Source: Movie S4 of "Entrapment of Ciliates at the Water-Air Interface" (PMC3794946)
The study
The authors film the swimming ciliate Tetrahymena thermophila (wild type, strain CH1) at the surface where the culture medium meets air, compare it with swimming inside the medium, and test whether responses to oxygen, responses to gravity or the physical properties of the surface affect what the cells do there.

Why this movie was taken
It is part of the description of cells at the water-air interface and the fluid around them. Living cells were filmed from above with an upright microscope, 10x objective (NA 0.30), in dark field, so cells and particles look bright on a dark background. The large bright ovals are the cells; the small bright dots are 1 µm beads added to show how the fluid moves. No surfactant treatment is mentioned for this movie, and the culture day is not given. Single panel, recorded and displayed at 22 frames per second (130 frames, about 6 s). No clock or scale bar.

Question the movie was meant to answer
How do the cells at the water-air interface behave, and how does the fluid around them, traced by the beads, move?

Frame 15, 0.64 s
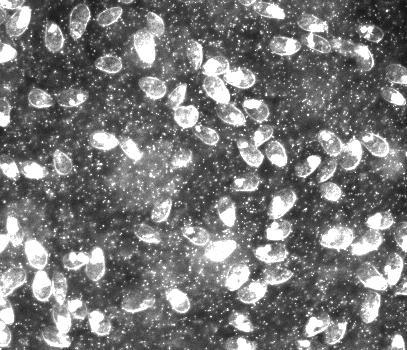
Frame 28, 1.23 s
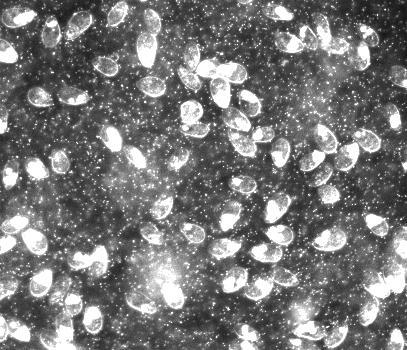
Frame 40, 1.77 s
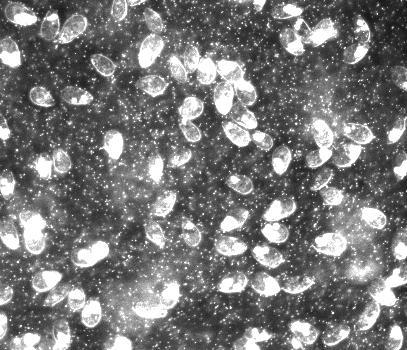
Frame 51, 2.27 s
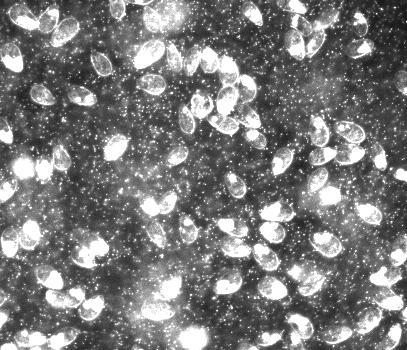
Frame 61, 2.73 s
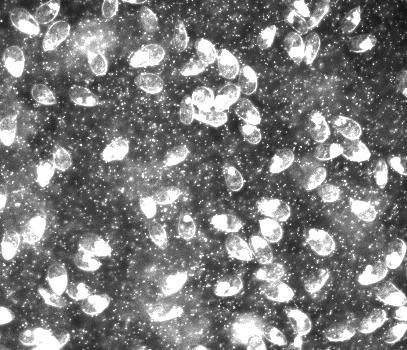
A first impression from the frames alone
A surface cell turns through roughly half a revolution while its off-axis bright mass stays on the same side, suggesting that axial roll is suppressed. Seen: the large cell's bright end swings clockwise from left to upper right. Facing along that end, the brightest mass stays on the cell's right-hand side for about five seconds. Two neighbours seem to keep a similar asymmetry, less clearly. Known: free Tetrahymena roll about their long axis as they swim, which would make an off-axis mass swap sides repeatedly. Inference: the cell may be docked with one fixed side to the interface, so torque that would cause roll appears as turning in the plane. A preferred docking side could also explain the shared handedness, and the oral side is an obvious candidate. The earlier notes propose that roll is converted to turning but do not test whether roll stops.

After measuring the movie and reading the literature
One trapped Tetrahymena turns flat without rolling over
One Tetrahymena cell caught under the water surface turned about 140 degrees in place over five seconds while a bright lump inside it stayed on the same side, so it was not rolling continuously as free swimmers do; about half of the tracked cells in the movie look alike in this, while the rest are unclear.

The main gap first: none of the three movies gave a rolling cell that could be measured, so the loss of roll is judged against synthetic roll and published free swimmers, not against a control in the same recording.

A free Tetrahymena rolls about its long axis as it swims. The first reader proposed that a cell trapped under the water surface turns in the plane without rolling. In the large cell, the observation holds. It turned 142 degrees clockwise over frames 15-130 and the saturated mass in its front half was on the right in 116 of 116 frames. Other measures of the same cell are less clean: right in 91% and 85% of frames, whole-cell brightness on one side in 69%, and a near-zero offset in early frames. The cell matched its earlier self (0.33) better than its mirror image (0.02); the mirror won 18% of comparisons, against 41-62% with synthetic roll. A slow partial roll remains possible, since the outline narrows.

Among all 28 tracked cells the mirror won a quarter or fewer of comparisons in 15, 26-39% in 9 and 40% or more in 4. In the other interface movie, S1, the counts for nine chosen cells were 3, 3 and 3; two clear cases travelled 200 and 236 pixels, one turning 454 degrees. So suppression is shown in one cell, supported in about half of those counted, and undecided or unsupported in the others. The solid-wall movie was inconclusive. Published free T. thermophila roll, with one example revolving at 24 radians per second, or some twenty turns in this time.

The interpretation is only partly supported. Loss of continuous roll is likely. Conversion of roll torque into turning, and the cause, are untested; little forward travel could contribute, although the authors infer that cilia keep beating. A preferred docked side came out against: masses lie right in 10 of 28 cells, left in 2-3 and near the axis in the rest, and the dominant turning direction is opposite in S4 and S1, unless one movie is mirrored.

The source paper does not report roll or turning direction in text, legends, Fig. 1 or Fig. 5; Figs 2-4, plots of concentration and speed, were not opened. The nearest opened paper describes free rolling; others describe sliding at surfaces. Two likely closer papers could not be read. I rate it a modest new case of a known kind. Decisive work needs higher magnification, an oral marker, and free swimmers in the same recording.

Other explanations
1. Roll is geared to forward travel and the cell hardly moves. FOR: 51 px is about 0.6 of a helical pitch if the cell is 50 um long (assumed scale; the movie has none). AGAINST: the paper infers normal ciliary beat; S1 cells 1 and 10 travel 200 and 236 px without turning over (2 cells only). About 25% as a full account of the large cell.
2. Slow or partial roll, under a quarter turn. FOR: narrowing outline, offset 2.7 falling to 0.6 px, near-zero early values. AGAINST: no clear side change. About 40%, compatible with suppression of continuous roll.
3. Contact stops nearby cilia, as proposed for ciliates at solid walls. AGAINST: source paper infers normal beating; cilia are not resolved here. About 30%, a mechanism for the same observation.
4. A dense vacuole acts as a keel. FOR: the masses are prominent only in the bead movie (inference that they hold beads). AGAINST: a keel should hang beneath rather than beside; S1 cells 1 and 10 lack such masses. About 7%.
5. Illumination or saturation. AGAINST: the mass turns 142 degrees with the cell. About 2%.
6. Aliasing at 22 frames/s: needs roll at almost exactly 22 Hz. Under 1%.

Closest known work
Nearest opened: PMC8531007 (Marumo et al. 2021; passages read): free T. thermophila roll right-handed as they swim, tracked with beads in food vacuoles; says only that some cells swim straight or randomly after hitting glass. What is left as new is loss of continuous roll at an air surface in the cells counted here. PMC3794946 (source; opened): same cells and trap, roll not analysed. PMC6284593 (passages read): Paramecium slides on glass with slower flow on the wall side; no roll in the passages returned. PMC8622496 (passages read): T. pyriformis gathers at air and glass surfaces; contact-suppressed beating; no roll. PMC5822344 (abstract only): E. coli circles at an air-liquid interface; other organism. Not readable: Ohmura et al. 2018 (PMC5879680) and Manabe et al. 2020 (cited in a check, not searched for by name); either may report it. From memory, a lead not a test: Jennings described ciliates that stop revolving on contact with a surface.

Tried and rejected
Threshold tracking gave only 6 clean tracks and was replaced by rigid registration. An apparent drift of the mass to the right in many cells is attributed to template-axis lag during clockwise turning; it mostly shrank after re-fitting outlines but persists in the large cell and cell 6. Docked side: after re-fitting, the mass is on average right in 10 of 28 cells, left in 2-3, near the axis in the rest, against a common side. Shared handedness: S4 21 clockwise, 1 counter-clockwise, 6 within 30 degrees, or 20, 2 and 6 after re-fitting; S1 has the opposite majority, 17 counter-clockwise, 7 clockwise, 5 near zero of 29. A mirrored recording cannot be excluded, so handedness cannot be used. S3 as rolling control: not usable. End-on round cell as direct roll readout: overlapped by a neighbour, not measured.

